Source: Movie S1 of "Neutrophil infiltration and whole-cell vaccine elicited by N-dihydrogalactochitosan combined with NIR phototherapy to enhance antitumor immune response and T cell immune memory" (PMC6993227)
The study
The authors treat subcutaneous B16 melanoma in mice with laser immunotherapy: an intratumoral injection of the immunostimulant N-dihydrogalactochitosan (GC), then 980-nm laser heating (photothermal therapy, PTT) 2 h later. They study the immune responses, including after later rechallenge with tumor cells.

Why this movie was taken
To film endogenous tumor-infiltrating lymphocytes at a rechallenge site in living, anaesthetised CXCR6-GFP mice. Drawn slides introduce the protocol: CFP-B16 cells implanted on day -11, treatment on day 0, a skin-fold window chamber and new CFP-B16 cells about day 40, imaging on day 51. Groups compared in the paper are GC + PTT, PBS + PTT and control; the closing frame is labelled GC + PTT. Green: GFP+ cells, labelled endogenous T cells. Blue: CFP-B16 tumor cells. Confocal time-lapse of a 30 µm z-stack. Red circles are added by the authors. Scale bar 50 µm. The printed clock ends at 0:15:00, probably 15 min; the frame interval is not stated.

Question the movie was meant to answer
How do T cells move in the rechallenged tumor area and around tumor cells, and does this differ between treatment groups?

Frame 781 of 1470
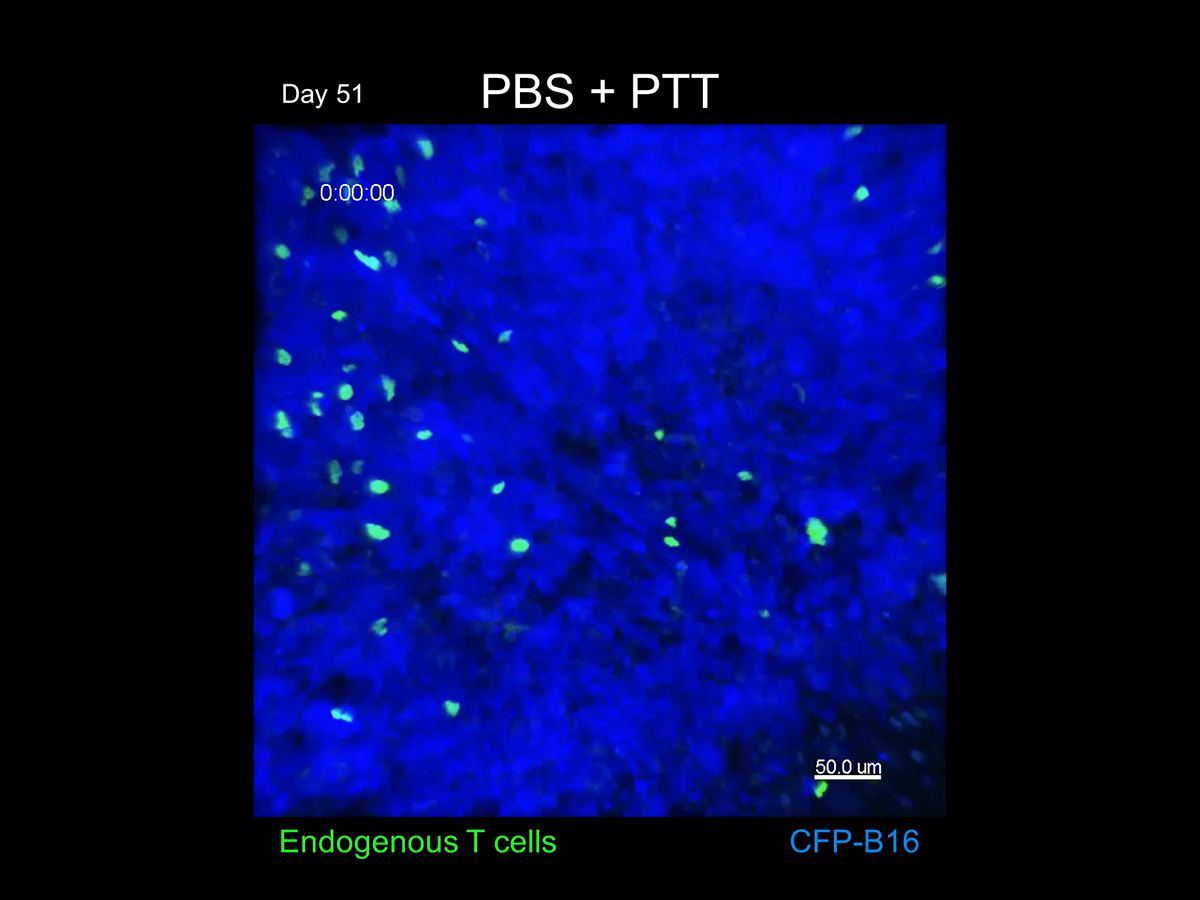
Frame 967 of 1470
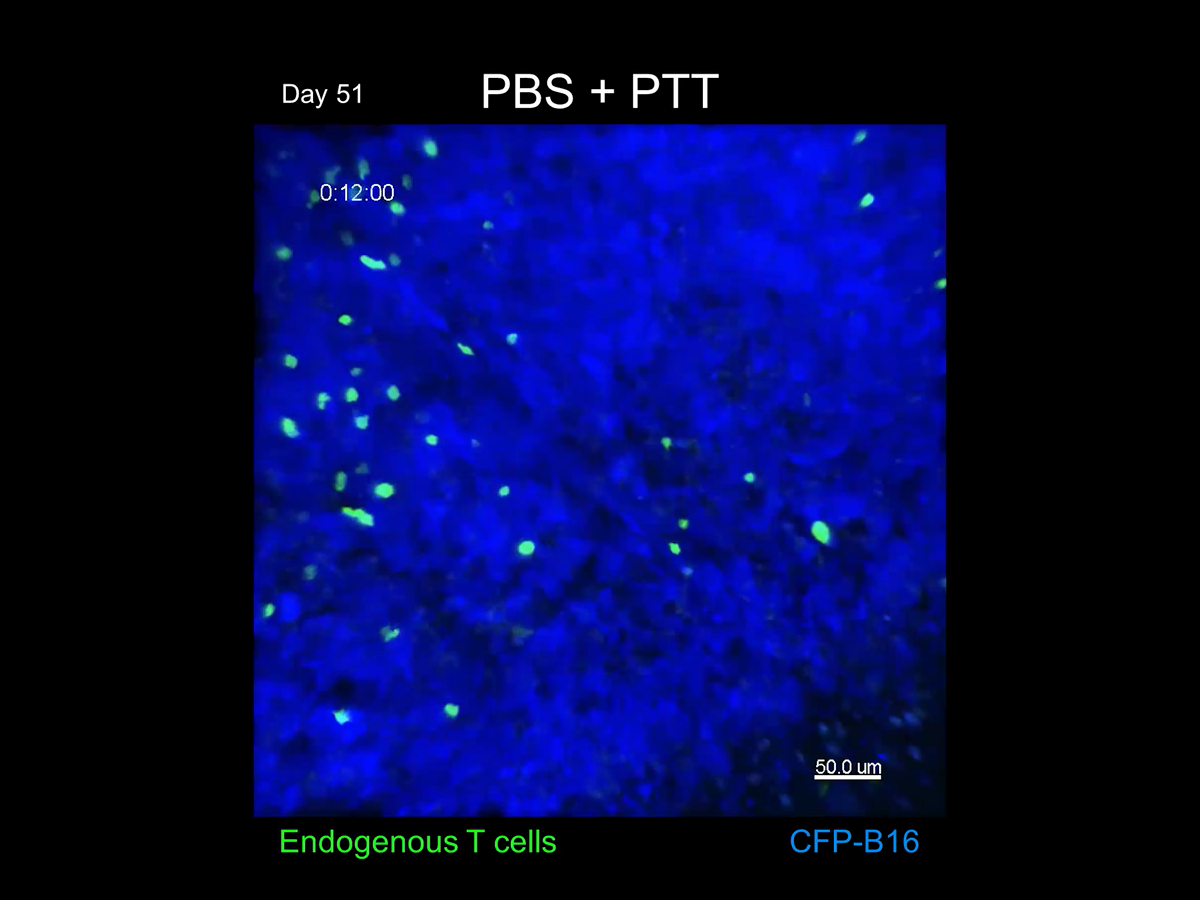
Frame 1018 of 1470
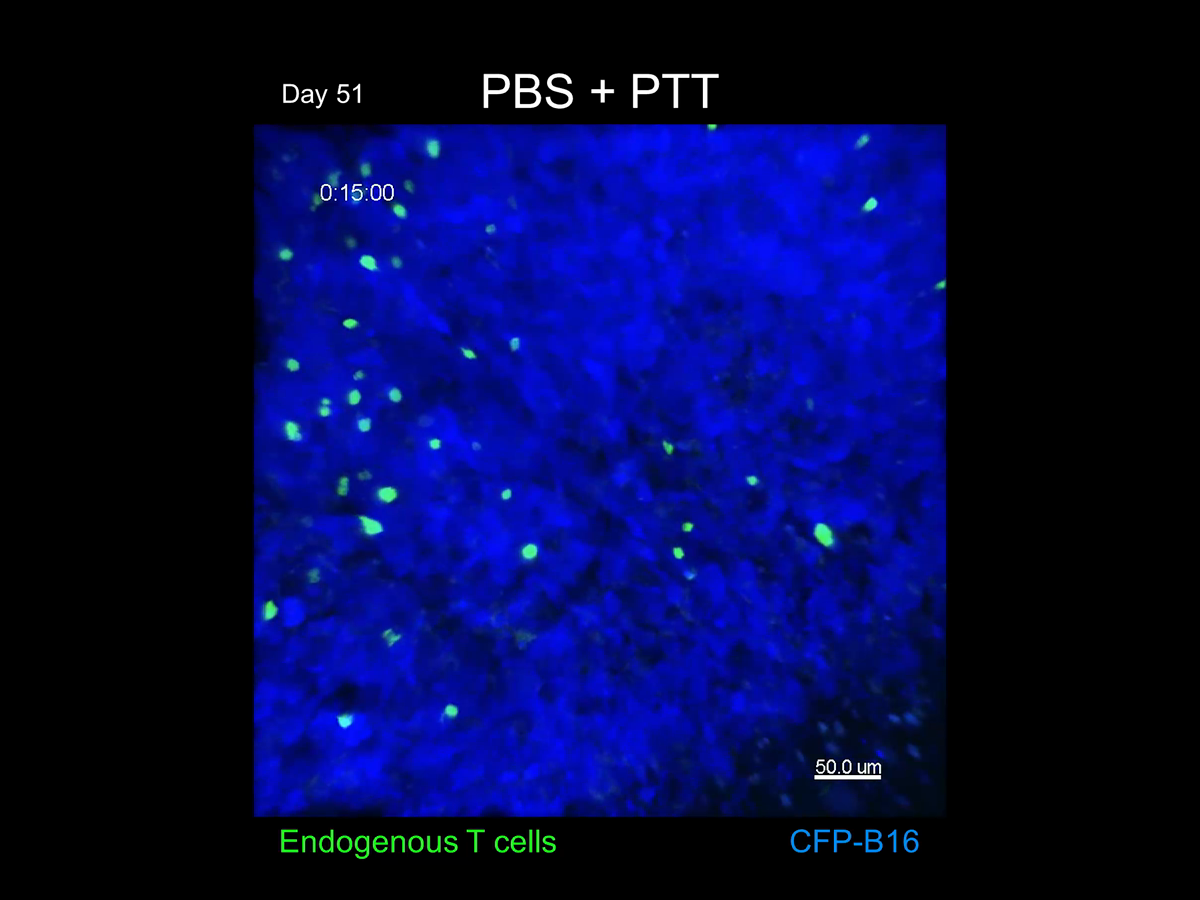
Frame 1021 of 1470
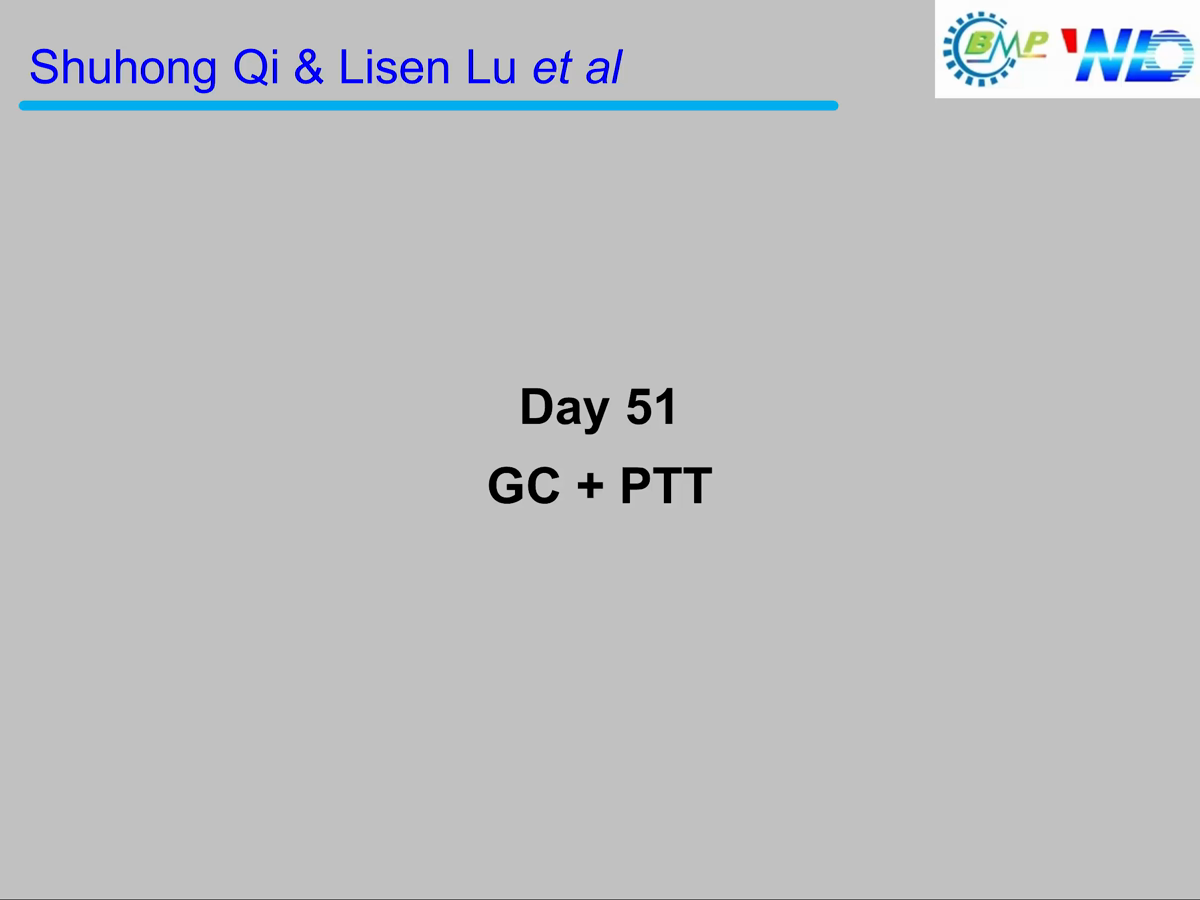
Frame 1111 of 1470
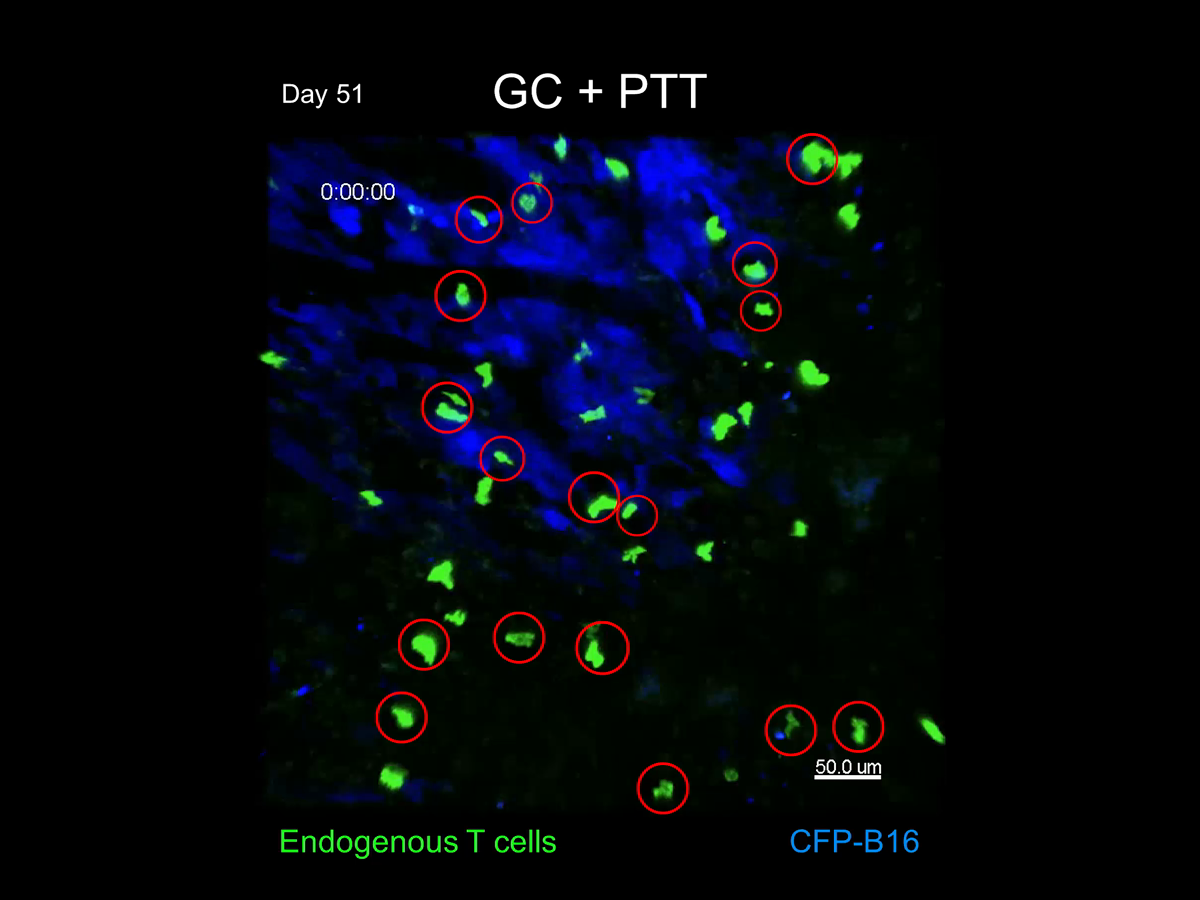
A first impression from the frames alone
Similar lymphocyte numbers but very different motility: infiltration and movement come apart. Seen: both fields hold about 40 GFP+ cells. In the heat-only field most move only with tissue drift, while in the GC + PTT field about half relocate by more than 20 µm within 8 min and many others reshape. Inference: GC + heat may change the functional state of the recalled cells rather than their number, or the sparser tumor may supply space, oxygen or chemokine that permits movement. Dense packing alone is not a full explanation, because some GC + PTT cells cross CFP-dense regions at several µm per minute, though they could pass above or below the tumor.

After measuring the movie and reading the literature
GC plus heat lymphocytes move; heat-only ones sit still
In one example field each, about half of the lymphocytes in a GC-plus-heat mouse crawl more than 20 µm in 8 minutes while nearly all in a heat-only mouse stay put, but the paper already reports the speed difference, and its pooled counts contradict the impression of equal numbers.

What cannot be tested comes first: one movie shows one field per treatment, so the cause of the difference is open.

The motion itself is plain. With 31 time points on the printed clock, the heat-only field holds a median of 44 green lymphocytes and the GC + PTT field 46. After drift correction 1 of 41 and 18 of 38 moved more than 20 µm in 8 min; mean speeds are 0.90 and 4.15 µm/min, and the control is still, 0 of 10. Heat-only tissue drifts over a 10 µm range, yet ignoring this raises its speed only to 1.32, and injected moving cells are recovered within 2%. GC cells also reshape and touch, which inflates centroid speed; net displacement, less sensitive to that, still separates the fields.

Equal number is a feature of these fields. The authors count 3.2-fold more cells with GC + PTT over 11-13 fields per group. Even here, per area of CFP-bright tumour, GC is 1.5-2.1 times denser. So "state rather than number" is not supported: the paper reports number and motility rising together.

Two explanations remain. Cell state: GC + PTT lymphocytes are more often CD69+ and CD8+ and less often regulatory. Tissue: the same group earlier found T cells at 3.1-5.9 µm/min at the B16 periphery but 0.87 in parenchyma, rising to 3.22 as tumour died; others find similar core-margin contrasts and oxygen dependence. The heat-only field is nearly solid tumour, the GC field a remnant.

The reader proposed matching local CFP. Scaling each panel to its own brightness, the typical 8-min displacement exceeds 20 µm in 5 of 9 GC tracks and 0 of 29 heat-only tracks, and heat-only cells within 60 µm of a CFP edge are still slow. This favours some role for cell state. Against it, no GC cell lies deeper than 60 µm, where 26 heat-only tracks sit; a quarter of matched GC cells are slow; the three heat-only cells in dimmer CFP are slightly faster; and the stack is projected, so cells may pass above tumour.

The speed and arrest contrast is the paper's stated result for this movie (Fig. 4E, G). Number and motility going different ways is known from checkpoint therapy, in the opposite direction. Only the matched comparison, on about ten cells, is unreported in what I read. The finding is real but ordinary, and interest is low.

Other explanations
(1) Position and tumour integrity alone (margin or remnant v parenchyma). FOR: same group's B16 chambers, CTLs 3.1-5.9 µm/min at the periphery, 0.87 in parenchyma, 3.22 in parenchyma at peak destruction (PMC5173323); core 1.36 v periphery 4.27 (PMC7387409); GC tracks are all within 36 µm of the CFP edge or outside. AGAINST: PBS cells 1-60 µm from an edge are still slow (19 tracks), though those edges may be gaps inside tumour, not its margin. About 30% as sole cause.
(2) Hypoxia: TILs 1.84 in core v 3.62 at margin, restored by oxygen (PMC6423744). No oxygen data here. About 10%.
(3) Artefact or poor PBS field: drift, linking and playback excluded; perfusion or anaesthesia in one mouse cannot be tested, but the paper's 432 PBS + PTT cells also average 0.99 µm/min. About 5%.
Separate question, numbers: equality reflects field choice. FOR: shown fields about 155 and 160/mm² (from a check counts) v Fig. 4C bars of about 270 and 840/mm² by my reading. About 90% that equality is not representative.

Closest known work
Nearest: PMC6993227 (source, opened): same movie, same speed contrast; differs in reporting 3.2-fold more cells. Left as new: only the CFP- and edge-matched comparison, on 9-17 GC tracks.
PMC5173323 (opened), same lab's window chamber and CXCR6-GFP model: T-cell speed by periphery, parenchyma and rejection stage; endogenous GFP T cells 3.8 (CTX-ACT) v 4.6 µm/min (ACT), number and motility both lower with CTX-ACT. Differs: adoptive therapy, no rechallenge or GC.
PMC7387409 (opened): core v periphery speeds; checkpoint therapy raised T-cell number but lowered speed, so number and motility going different ways is known. Differs: transferred OT-1 cells, opposite sign.
PMC6423744 (opened): oxygen limits TIL motility in tumour cores; lung sarcoma.
PMC10730658 (opened): review repeating the GC + PTT arrest result.

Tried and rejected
Drift as source of the contrast: rejected. Tracker blind in the bright blue PBS field: rejected by injected cells. Linking gate 10 v 15 µm: 17 of 37 v 18 of 38 GC cells, no real change. Reshaping alone inflating GC speed: real but not sufficient, since net displacement separates the fields. Panel gain making the CFP match spurious: result survives scaling each panel to its own 99th percentile, though absolute density stays unknown. Matching deep tumour (>60 µm from edge): impossible, no GC tracks there. Cell size as sign of activation: dropped, display gain unknown. Literature searches returned no other rechallenge TIL motility study; a CTLA-4 motility paper recalled from memory was not retrieved and is not used.

